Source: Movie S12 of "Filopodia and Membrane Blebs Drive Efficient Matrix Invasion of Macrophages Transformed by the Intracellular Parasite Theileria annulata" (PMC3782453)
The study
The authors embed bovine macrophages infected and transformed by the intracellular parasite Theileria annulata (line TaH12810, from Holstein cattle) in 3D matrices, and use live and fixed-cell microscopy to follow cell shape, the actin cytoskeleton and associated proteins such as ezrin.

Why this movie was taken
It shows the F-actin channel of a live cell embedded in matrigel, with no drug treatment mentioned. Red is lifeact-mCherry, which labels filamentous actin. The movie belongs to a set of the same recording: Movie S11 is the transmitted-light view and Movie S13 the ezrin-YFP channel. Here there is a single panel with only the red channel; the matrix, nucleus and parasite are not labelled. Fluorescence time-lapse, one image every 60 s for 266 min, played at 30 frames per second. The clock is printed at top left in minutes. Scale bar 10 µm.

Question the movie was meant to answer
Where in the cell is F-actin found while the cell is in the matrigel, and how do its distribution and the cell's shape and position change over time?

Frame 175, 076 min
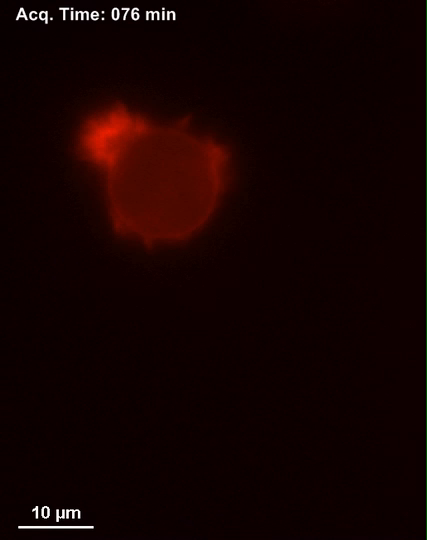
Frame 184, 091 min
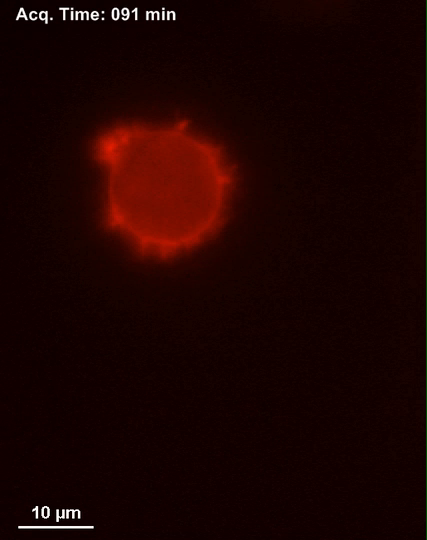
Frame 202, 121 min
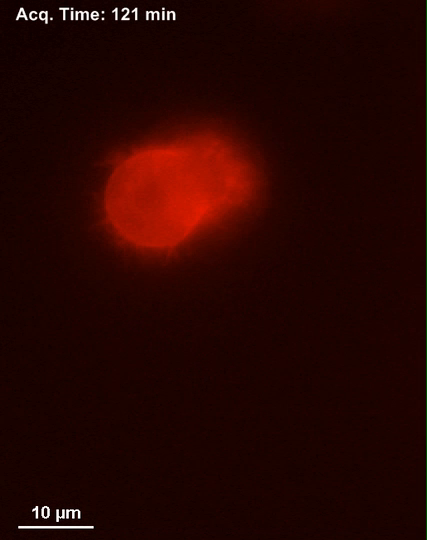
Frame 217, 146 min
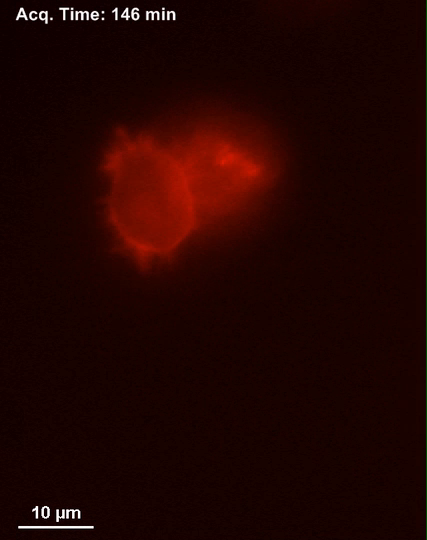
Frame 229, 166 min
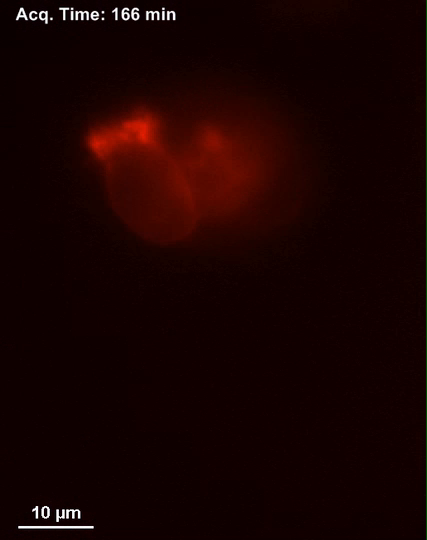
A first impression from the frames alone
The daughter rebuilds its actin cap close to where the mother's cap stood and along nearly the same axis. Seen: the mother's cap shrinks to a small tuft by 101-111 min and is almost gone at 126 min. Projections return on that side by 141 min. By 166 min one new cap fills it, with the smooth body lying on the same side of the cap as in the mother. The division axis lies roughly across the old axis, so geometry of division alone does not predict this return. The notes link the old and new necks but do not treat the cap's return as positional memory. Established: many animal cells dismantle front-rear polarity in mitosis and set it again afterwards. Inference: the site could be remembered by the matrix (a softened or opened pocket, or bound ligand), by a cortical remnant such as adhesions or retraction fibres, or by an outside gradient. With one daughter, chance is not excluded, especially as the sister blocks the other side.

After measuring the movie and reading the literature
Daughter cell's new front regrows near mother's front
In the one division filmed (1 of 1, and in 1 of its 2 daughters), a parasite-transformed macrophage in a gel rebuilt its actin-rich front close to where the mother's had been, near a small tuft that had outlasted cell rounding; whether the tuft, the gel or chance fixed the place is untested.

A Theileria-transformed macrophage in Matrigel begins with a large actin-rich cap at upper left and a smooth body behind it. It rounds up and divides, and the daughter that stays in focus builds a new cap. The first reader said this cap returns near the old one along nearly the same axis. That is correct for the one division available, in one of its two daughters. The mother's axis is 142-148 degrees; the daughter's cap appears at 119-122 (134-137 by a cruder automatic mask) and reaches about 143 by that mask at 181-191 min. Its centre is first 4.1 µm, then 1.7 µm, from the mother's last full position, or 2-2.7 µm after drift correction.

What lies between is less tidy than 'the cap goes and comes back'. A tuft remains at 147-150 degrees during rounding in lifeact and ezrin. At 126-131 min ezrin and a phase knob still mark it, though lifeact is nearly flat at 131 min. Projections revive there from 136 min.

The remnant could explain the return, but the movie does not show that it does, and some measurements go the other way. The bottom rim was brighter than the remnant throughout 96-116 min and was lost. At 151 min the lower-left cluster was brighter than the old site, and at 156 min the strongest upper focus stood about 40 degrees from the remnant. Ezrin was not raised at the new cap at 161 min. The choice among clusters was made late, between 156 and 161 min.

Chance is a close rival: with the sister blocking one side, a first match within 25 degrees would arise about one time in five (inference). Matrix conditioning is also open. In Movie S3 an interphase cell keeps returning to the same tunnel ends, but I saw no distinct pocket here. 'Point away from the sister' fails by 65-90 degrees. The sister appears by eye to go to upper right, which argues weakly against a strong gradient.

The decisive tests (many divisions, both daughters in 3D, removing the tuft or changing the matrix) cannot be run here. S2-S4 offered no scorable division.

Fig. 4 and the text read use these movies for ezrin and actin in migration, not division. Memory of the mother's footprint through mitotic remnants is established in 2D, and rounding to divide in Matrigel is known. What is left is a single 3D example involving one invasive front, with its cause unknown.

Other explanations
1) Chance plus the sister blocking one side, about 30%. For: one daughter; first match only within 25 degrees. If about 120 of 360 degrees are blocked, such a match arises about one time in five (inference, 50/240). Several clusters competed and any could have won. Against: position as well as angle match, and the gap narrows.
2) Local matrix memory (opened or softened pocket, bound ligand), about 20%. For: the site is fixed in the field; S3 shows one interphase cell returning to the same two tunnel ends, and the paper says digging off the first axis is rare. Against: phase averaged over 101-116 min shows no distinct pocket, but the texture test did not discriminate.
3) External gradient, about 7%. Against: the blurred sister seems to extend to upper right (about 45-55 degrees, by eye, not measured), roughly 90 degrees away. A weak shared upward cue is not excluded.
4) Division geometry alone (front always opposite the sister), about 5%. Opposite is about 210 degrees; the cap is at 119-144, so 65-90 off. A weaker rule, 'anywhere off the sister', is part of rival 1.
5) Drift, focus or display artefact, under 3%: drift is about 1 µm by 181 min and three channels agree.

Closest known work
Nearest opened paper: PMC7614879 (passages). In 2D culture, retraction fibres and adhesions left during mitosis are a memory of interphase shape, and daughters respread into the mother's footprint; oncogenic Ras breaks this. Same: daughters reuse the mother's place via remnants. Different: flat epithelial culture and whole footprint. Left as new: one example of a single invasive front returning in one daughter of an amoeboid cell in gel, cause unknown.
PMC4872764 (opened, passages): long-axis division in 3D collagen; HT1080 and MDA-MB-231 in Matrigel divide round. Same: 3D, rounding in Matrigel. Different: division axis; the passages read do not treat the daughter's front.
Source PMC3782453 (opened): tunnel-end polarity in interphase, not across division.
Abstracts only: PMC4696517 (daughters return into pillar confinement); PMC7521479 and PMC4910015 (adhesion or cortical memory orients the spindle).

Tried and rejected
Stage drift as the cause of the match (too small). Front always opposite the sister (off by 65-90 degrees). Complete loss of the old cap before regrowth (a tuft remains). A visible matrix pocket (none distinct; the texture test was not discriminating, as the SD at the old cap, 2.62, lies within the 1.44-3.17 of the other boxes). The whole-rim median was a poor reference after division because the sister's blur raises it, so local boxes were used. Repeats in S2-S4 (none scorable). Matching clocks between channels by image difference failed; printed clocks were compared by eye.

